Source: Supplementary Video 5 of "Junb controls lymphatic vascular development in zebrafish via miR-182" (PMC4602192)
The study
The authors inject zebrafish embryos with morpholinos (antisense oligonucleotides that reduce expression of a chosen gene) against the transcription factor genes junba and junbb or against the microRNA miR-182, and examine the blood and lymphatic vessels of the trunk.

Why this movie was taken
It is the control in a set of live recordings made to check blood flow and the arterial or venous identity of the intersegmental vessels in the trunk. It shows the trunk region of one representative embryo at 72 hours post fertilization, injected with a standard control morpholino (std-MO). The image is a single transmitted-light view, with no fluorescence visible. The knockdown experiments used the Tg(fli1:EGFP)y1 line, but the line is not stated for this movie. The printed clock runs from 00:00:00 to 00:00:06, read here as about 6 s; there are 157 frames, about 96 of them distinct. No scale bar is given, and no structures are labelled in the frames.

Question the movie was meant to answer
Is there blood flow in the trunk of a control embryo, and if so, where and how does it move?

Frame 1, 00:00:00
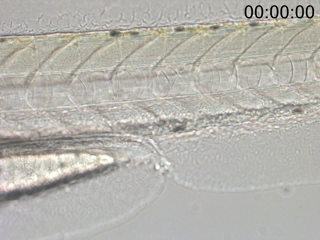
The zebrafish trunk circulation is a closed loop at this stage. The dorsal aorta, beneath the notochord, normally carries blood tailward, and the caudal and posterior cardinal veins return it toward the heart. Intersegmental vessels run between the somites and join a paired dorsal vessel above the neural tube. Arterial ones carry blood up from the aorta, while venous ones drain it down to the vein, so the direction red cells travel reveals each vessel's identity. Lymphatics also form nearby, but they normally carry no red cells and would be hard to see without a label. This control provides the baseline for judging the junb and miR-182 knockdowns.

The embryo's trunk looks well formed: regular oblique myosepta separate the muscle blocks, large vacuolated cells fill the notochord, and the yolk extension tapers toward the vent, placing the head beyond that end of the view. Small refractile bodies just under the notochord are probably red cells in the aorta, whose haemoglobin and curved surfaces give contrast without a label. The pinkish granular band above the gut, and its continuation behind the vent, probably marks the vein. The intersegmental vessels are hard to separate from the myosepta. One still cannot show flow; displacement of these cells must establish it.

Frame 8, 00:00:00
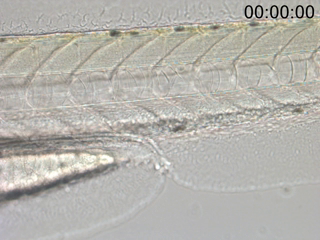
Blood is moving tailward through the dorsal aorta, and its speed rises and falls with the heartbeat. Just under the notochord, the red cells first stand out as separate refractile bodies, and their whole pattern shifts toward the vent, slowing from about 2.6 to 1.3 somite lengths per second. They then dissolve into faint lengthwise streaks, and a few begin to reappear at the end. The notochord and myosepta stay sharp throughout, so neither body movement nor a focus shift explains this. Most likely each ventricular contraction drives the cells fast enough to smear during a single exposure, and they become distinct again as aortic flow slows between beats. The interval is only about a quarter of a second, which fits part of one cycle at the 2–3 beats per second typical of larvae this age.

The return side is moving too. Cells in the band above the gut and behind the vent shift headward, which identifies the posterior cardinal and caudal veins. Single red cells also pass between the somites: in one intersegmental vessel above the yolk extension they climb away from the aorta, so it is arterial, while in its neighbours on both sides and in vessels behind the vent they descend toward the vein, so those are venous.

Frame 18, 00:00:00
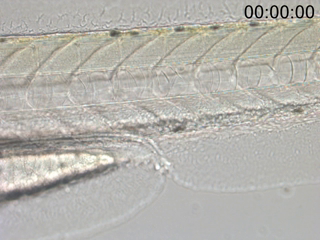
The heart completes another beat, because the aortic red cells repeat the sequence seen before. Just under the notochord, the few cells that had begun to reappear become a row of separate refractile bodies, smear into faint lengthwise streaks, and start to emerge again at the end. The surrounding notochord and myosepta stay sharp. A second cycle makes a chance clearing of cells less likely and supports the pulsatile-flow reading: blood slows between contractions, then the next ejection drives it too fast to resolve. One full cycle takes roughly 0.35–0.4 s, or about 2.5–3 beats per second.

In the slow phase the clusters and gaps of the row can be matched from one moment to the next. They shift toward the vent at about 2, then 1.3 somite lengths per second, so aortic flow is still tailward while it decelerates. The vein stays granular without the aorta's obvious alternation, and its cells keep streaming headward. Red cells continue up the arterial intersegmental vessel above the yolk extension and down its neighbours, so the loop from aorta to somites to vein is carrying blood throughout the beat.

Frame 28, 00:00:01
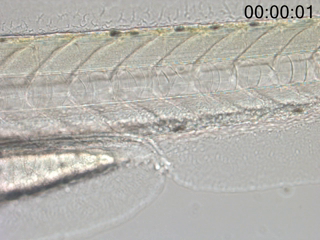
The aorta passes through a third pulse, with the same timing as the last two, so the heartbeat of this control embryo looks regular. Beneath the notochord, the red cells sharpen into a row of separate bodies, blur into lengthwise streaks for the middle of the interval, and just start to re-emerge at the end. As they sharpen, their pattern moves toward the vent and slows from about 3.7 to 1.9 somite lengths per second, so aortic blood keeps moving tailward between its fast phases. In fish, elastic recoil of the compliant outflow tract (the bulbus arteriosus, PMC8596013) can extend forward flow after each contraction, which could contribute here, though the heart is out of view.

The cells become distinct along much of the visible aorta almost together, as expected if a pressure pulse slows the whole column rather than one cluster of cells passing through. The veins keep flowing headward with much less change in texture than the aorta. Behind the vent, a single red cell enters a venous intersegmental vessel from the dorsal side and travels steadily down it, while other cells climb the arterial vessel above the yolk extension.

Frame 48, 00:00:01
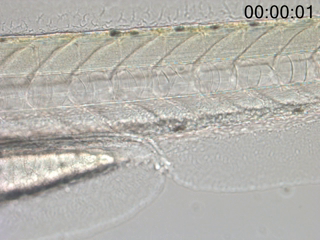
The aorta carries two more pulses, continuing the regular beat. Beneath the notochord, the red cells sharpen into a row, smear into streaks, sharpen and smear again, and are just re-emerging at the end. Equivalent phases recur about 0.4 s apart, again close to 2.5 beats per second, with no sign of a missed beat.

In both slow phases the row shifts toward the vent, slowing to about 1.3–1.7 somite lengths per second, and the arrangement of cells differs from one beat to the next. Each beat therefore replaces the cells in this stretch, meaning net tailward transport rather than blood rocking in place.

The posterior cardinal vein streams headward without stopping. It is slowest around the moment the aorta is driven again and quickens shortly after each ejection, so a weak pulse does seem to reach the venous side, perhaps damped by capillary beds and compliant vessels. Between the somites, several red cells in turn descend a venous vessel behind the vent, while others climb the arterial vessel above the yolk extension.

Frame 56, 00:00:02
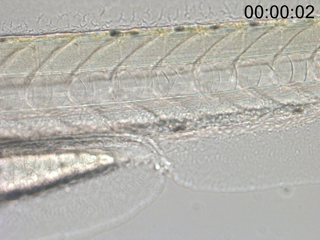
The aorta completes another slow phase and is then driven by the next heartbeat, with the deceleration and acceleration looking unequal. Beneath the notochord, the red cells go from barely emerging to a row of round, separate bodies that stays distinct for two successive moments. Over this time the row slows from about 2.8 to 1.1 somite lengths per second, still moving toward the vent. Within less than 0.1 s it dissolves into lengthwise streaks, and traces are only starting to separate at the end. The gradual slowing and abrupt loss fit a pressure wave with a steep rise as the ventricle ejects and a slower decline as the arterial tree empties, although the sampling is too coarse to trace that waveform exactly.

At its slowest the aortic blood advances only about one cell diameter between successive moments, so flow falls far below its peak without stopping or reversing. The caudal vein flows headward throughout and is slightly slower around the moment of ejection than just after it. Red cells climb the arterial intersegmental vessel above the yolk extension and descend its venous neighbours.

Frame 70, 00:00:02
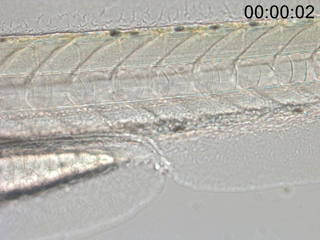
The heart drives another full aortic cycle: blood slows, is accelerated, then slows again. Under the notochord, the red cells go from streaks to separate bodies, are lost to streaks through the middle of the interval, and return as a continuous row at the end. The two slow phases are about 0.4 s apart, so the rhythm remains near 2.5 beats per second.

The first slowing can be followed step by step. The pattern of cells and gaps moves toward the vent at about 3.7, then 2.2, then 1.1 somite lengths per second before the next ejection smears it, so the run-off between beats is a progressive deceleration of tailward flow. The head-side and vent-side stretches of the aorta sharpen and blur almost together, and the small differences between them are too slight to show a pulse travelling down the vessel.

The posterior cardinal and caudal veins carry cells headward through both phases. Between the somites, a red cell creeps down a venous vessel at the tailward edge of the view, and cells keep climbing the arterial vessel above the yolk extension.

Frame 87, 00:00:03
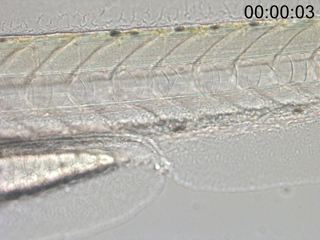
The aorta goes through another beat, and its slow phase shows clearly which way the cells move. Beneath the notochord, the red cells smear into streaks early in the interval. They then sharpen into separate bodies for two successive moments less than 0.1 s apart, smear again, and begin to re-emerge at the end. The slow phases remain about 0.4 s apart.

As the row sharpens, its clusters and gaps shift together toward the vent, at about 3.2 and then 1.5 somite lengths per second. That is tailward flow losing speed late in the cycle, before the next ejection drives it on.

The posterior cardinal vein flows the opposite way, toward the heart. It quickens while the aortic cells are reappearing and is slower around each ejection, as expected if the pulse reaches the vein late and damped. One red cell travels down most of a venous intersegmental vessel behind the vent, a second creeps down the vessel at the tailward edge, and cells above the yolk extension climb the arterial one.

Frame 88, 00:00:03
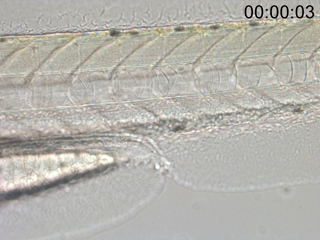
The aorta is in another slow phase between heartbeats. Just beneath the notochord, red cells that were mostly faint streaks with a few bright points now form a beaded row of separate bodies above the yolk extension and on past the vent. The notochord sheath and gut wall stay equally sharp, so slower blood explains this better than refocusing. The clusters already visible have shifted toward the vent by about a fifth of a somite length, a tailward speed near 3 somite lengths per second, so the blood is slowing but not yet at its slowest.

Behind the vent, the caudal vein along the ventral edge looks slightly more beaded, while its cells and those of the posterior cardinal vein step headward. Between the somites, a red cell climbs the arterial vessel above the yolk extension, and a cell behind the vent moves down a venous vessel. The circuit is therefore moving in all its parts at this instant, out along the aorta and back along the vein.

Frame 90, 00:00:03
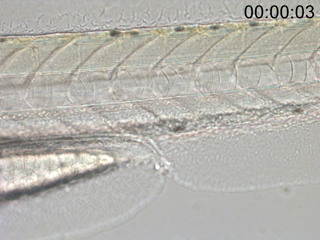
Aortic blood stays in its slow phase, probably close to the low point before the next heartbeat. Beneath the notochord, above the yolk extension, the red cells go from a slightly drawn-out row to crisper, rounder bodies in short clusters separated by gaps, while the notochord sheath and gut wall look unchanged. The clusters and gaps keep much of their arrangement and shift together toward the vent by only about a tenth of a somite length, roughly 1.5 somite lengths per second. This is most simply the same deceleration continuing as arterial pressure runs down, with no new ejection yet, and it shows that the blood is still creeping tailward.

The caudal vein behind the vent stays grainy, and the posterior cardinal vein above the gut carries its cells headward, faster than the aorta is now moving. The intersegmental vessels slow as well: the red cell in the venous vessel behind the vent advances only a short step downward, and the cell in the arterial vessel above the yolk extension a short step upward.

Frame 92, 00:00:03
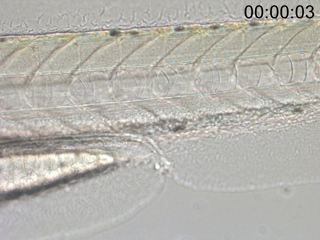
The next heartbeat has reached the trunk and driven the aortic blood out of its slow phase. The separate red cells beneath the notochord, above the yolk extension, give way to faint lengthwise streaks in less than 0.1 s, with no intermediate stage captured. The oblique myosepta crossing the aorta now show clearly and stay sharp, so the cells have not simply gone out of focus. Most likely ventricular ejection accelerated them enough to smear within one exposure. The abrupt onset, after a more gradual sharpening, again fits a steep systolic rise and slower run-off.

The caudal vein behind the vent does the opposite: its cells look more beaded along the ventral edge while the aortic cells are streaked. The venous side is therefore still in its own slower phase, although its cells keep moving headward, which fits a pulse that arrives there late. The venous intersegmental vessels also lag: behind the vent, a red cell barely descends in this step although the aorta has already been accelerated, while cells above the yolk extension keep climbing the arterial vessel.

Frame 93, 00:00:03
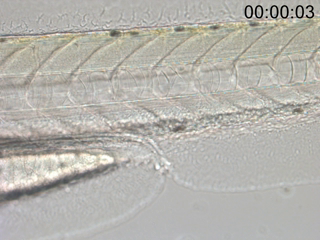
Aortic blood is still in the fast part of the cycle, in the wake of the last ejection. Beneath the notochord, the red cells remain mostly fine, indistinct texture, with the myosepta visible through them and no beaded row yet, so the blood has not begun to slow enough to be resolved.

The caudal vein changes more. Behind the vent, its cells were beaded along the ventral edge and are now drawn into smoother, wavy lengthwise traces, although the static tissue is no less sharp. The venous blood has therefore probably sped up, after the aorta did. That ordering fits a delayed, damped heartbeat reaching the venous return.

The venous intersegmental vessels support this. Behind the vent, the red cell that had barely moved now takes a clear step down toward the vein, and the chain of cells in the venous vessel above the tip of the yolk extension also descends further. Drainage from the somites thus seems to quicken a little after the aorta is driven, though this is only one step between two moments.

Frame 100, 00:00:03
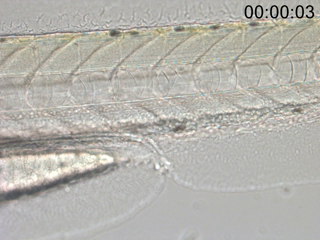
Aortic blood runs down from its fast phase into the next slow phase, completing another beat. Beneath the notochord, above the yolk extension, the red cells first remain lengthwise streaks. Grains then emerge from the streaks, and the cells end as a beaded row of separate bodies, while the notochord sheath and gut wall stay equally sharp. Once the row is distinct, its clusters shift together toward the vent, slowing from about 2.8 to 1.3 somite lengths per second. This passage through intermediate stages contrasts with the abrupt loss at the last ejection, and shows a progressive fall in tailward flow as arterial pressure runs off between contractions.

Behind the vent, the caudal vein turns from smooth to more granular by the end, as its own faster phase passes, and its cells keep moving headward. In the arterial intersegmental vessel above the yolk extension, several red cells enter at the aortic end and climb. A dense chain of cells descends the venous vessel next to it toward the vent, and others descend the venous vessels farther back.

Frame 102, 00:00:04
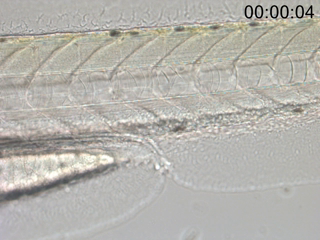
The next heartbeat accelerates the aortic blood again, ending the slow phase. Just beneath the notochord, the beaded row of red cells above the yolk extension is replaced by smooth lengthwise streaks. The oblique myosepta crossing it stay sharp, so this is faster flow rather than lost focus. The repeat shows that the pulses continue past mid-recording, but streaks alone give no direction.

The change is confined to a narrow strip. Between that strip and the gut, the granular band that includes the posterior cardinal vein keeps its texture, and its cells step headward at a pace not visibly raised by the ejection. The venous blood is therefore not sped up at the same instant as the aortic blood.

Behind the vent, the caudal vein also stays granular while the aorta is streaked, as at the previous ejection, and this repeat strengthens the reading of a delayed venous pulse. The intersegmental vessels have not yet responded either: red cells in the arterial one above the yolk extension and in its venous neighbour take only short steps, upward and downward respectively.

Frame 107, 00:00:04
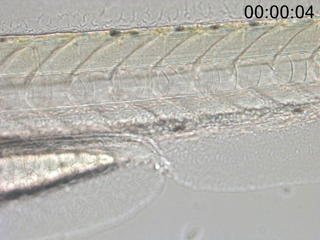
Aortic blood decelerates from its fast phase and is just entering another slow phase. Beneath the notochord, the red cells stay as smooth lengthwise streaks at first. Wavy, elongated traces then emerge, and only at the end do these break up into small separate bodies above the yolk extension, while the notochord sheath and gut wall stay sharp. As the traces separate, their pattern can be matched and moves toward the vent at about 4 somite lengths per second, so this is tailward blood still travelling fast as arterial pressure runs off.

The caudal vein changes the opposite way. Just behind the vent, its grains were distinct while the aorta was streaked, and now some are drawn into longer traces as aortic cells reappear. The same order followed an earlier beat, so a delayed, damped pulse in the venous return is now more likely than passing clusters of cells. The venous intersegmental vessels behave alike: red cells behind the vent descend with longer steps than at the moment of ejection. Cells in the arterial vessel above the yolk extension climb.

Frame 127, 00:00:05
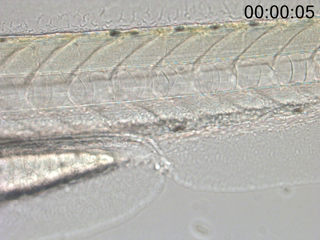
The heart sends two more ejections into the aorta, and the blood slows after each. Beneath the notochord, the emerging red cells become a full beaded row, smear into streaks, return as grains and wavy traces, smear again, and begin to reappear as faint, elongated bodies. The two fast phases are about 0.4 s apart, so the rhythm has stayed near 2.5 beats per second into the fifth second. Between the ejections, the cells' tailward speed falls from about 4 to 2 to 1 somite lengths per second, so the second slow phase reaches nearly the same low as the first even though its row looks less crisp.

The caudal and posterior cardinal veins flow headward. They are slowest around each ejection and quicken shortly afterward, twice in succession, which supports a delayed, damped pulse in the venous return.

In the dorsal part of one somite, a fine pair of lines beside the myoseptum follows the path taken by descending red cells, so these are probably the walls of a venous intersegmental vessel. Behind the vent, successive red cells descend two other venous vessels, while cells climb the arterial vessel above the yolk extension.

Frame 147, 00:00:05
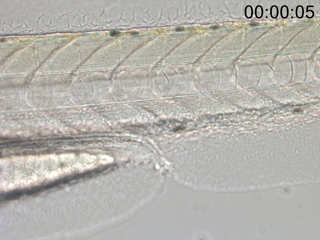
Two more heartbeats pass through the aorta, at the same pace as before. Beneath the notochord, the elongated red cells finish separating into distinct bodies, smear into lengthwise streaks, return as grains that sharpen into a full beaded row, smear again, and finally begin to re-emerge. The slow phases and the fast phases each recur about 0.4 s apart, so the rhythm remains near 2.5 beats per second. In the second slow phase the row moves toward the vent at about 3.5, then 1.7, then 1.3 somite lengths per second, the same deceleration of tailward flow as in earlier beats.

The fine paired lines in the dorsal somite stay in place, and a similar faint line lies in the next somite toward the tail. Red cells travel along both: downward in the first and upward in the second. These are therefore intersegmental vessel walls, one venous and the next arterial, the alternation that is common in the zebrafish trunk (PMC6737902).

The posterior cardinal vein flows headward and again quickens a little after each ejection. Behind the vent, cells leave one venous vessel at its lower end as new ones enter it from the dorsal side.

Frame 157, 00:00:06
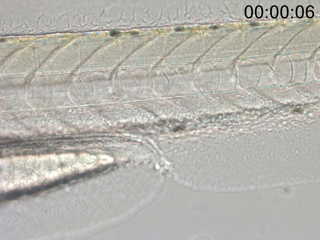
The heart drives the aorta through one more full cycle, with the pulse continuing to the end of the recording. Beneath the notochord, partly emerged red cells sharpen into a beaded row that advances toward the vent at about 1.7 somite lengths per second, then smear into smooth streaks that persist through the middle of the interval. They begin to separate again at the end, about 0.4 s after the equivalent phase and moving tailward roughly twice as fast. The posterior cardinal vein above the gut flows headward, slowest around the ejection and faster afterward, without the aorta's large alternation.

For this control, the movie therefore shows brisk, regular tailward flow in the aorta at about 2.5 beats per second, steadier headward flow in the veins with a small delayed pulse, and red cells crossing the somites in both directions. Of the eight intersegmental vessels in view, five drain downward and are venous, while three fill upward from the aorta and are arterial. Three of these assignments, including two of the arterial ones, rest on weaker evidence. The fine lines in the dorsal somites are walls of these vessels. Along the back, cells leave the top of the arterial vessel above the yolk extension in both directions toward neighbouring venous vessels, which completes the loop.

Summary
The heart drives blood through the trunk in pulses, and the red cells' own optical contrast reveals a complete circuit. Beneath the notochord, in the dorsal aorta, red cells alternate from 0 to 6 s between separate bodies and lengthwise streaks. The row is clear at one 3 s frame and smeared at the 4 s frame. Stationary myosepta and the notochord sheath stay sharp, so changing blood speed explains this better than movement or refocusing. Equivalent phases recur every 0.39 s, about 2.55 beats per second, with no missed beat. Whenever the cells are distinct, their pattern shifts toward the vent and decelerates from about 4 to 1 somite lengths per second, then is lost abruptly at the next ejection. Blood returns headward through the caudal and posterior cardinal veins at about 4–4.5 somite lengths per second, varying by only about a tenth around the mean. Single red cells cross the somites in intersegmental vessels, upward in some and downward in others, and meet in the dorsal vessel along the back.

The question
The movie answers yes. Blood flows tailward in the aorta, in regular pulses, and headward in the veins, more steadily. Eight intersegmental vessels are in view, all perfused. From head to tail they run venous, arterial, venous, arterial, venous, venous, arterial, venous, judged by whether red cells descend toward the vein or climb from the aorta. Five of these directions are secure. The fourth, fifth and seventh are weaker, because their cells are fewer, fainter or fast for the frame rate. Vessels of the two body sides overlap in a transmitted-light view, so far-side vessels could be missed or mixed in. Flow direction shows functional identity; no molecular marker of artery or vein is shown. Peak aortic speed is not measured, because the cells smear.

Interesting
First, aortic blood decelerates over three or four sampled moments but is accelerated within one or two, and at its slowest it still creeps tailward, about one cell diameter between moments. This could reflect outflow-tract recoil and peripheral run-off. I am confident of the pulsing, direction and asymmetry, less of the exact waveform. High-speed imaging of gata1-labelled red cells, synchronised with the heart, would measure it.

Second, both veins pulse weakly and late: they are slowest just after the aorta is driven and fastest roughly 0.1 s after the aortic cells are most smeared. The venous intersegmental vessels also quicken late. The venous rhythm repeats across the recording, so confidence is good, although the lag is only one or two sampled moments. Other work found strong pulsation in arterial intersegmental vessels and weaker pulsation in venous ones and the cardinal vein, and proposed that strong pulsation stops endothelial cells migrating upstream (PMC6294260). Simultaneous velocity traces before and after changing heart rate would test the lag.

Third, arteries and veins mostly alternate here, and cells leaving the top of one arterial vessel spread along the back in both directions to neighbouring venous ones. Across the trunk, wild-type embryos reach a near 50:50 balance with imperfect alternation (PMC6737902), and three arterial to five venous in a short stretch is compatible with that. Eight vessels in one embryo cannot set a baseline; counting both sides of many control and knockdown embryos, with arterial and venous endothelial reporters, would.

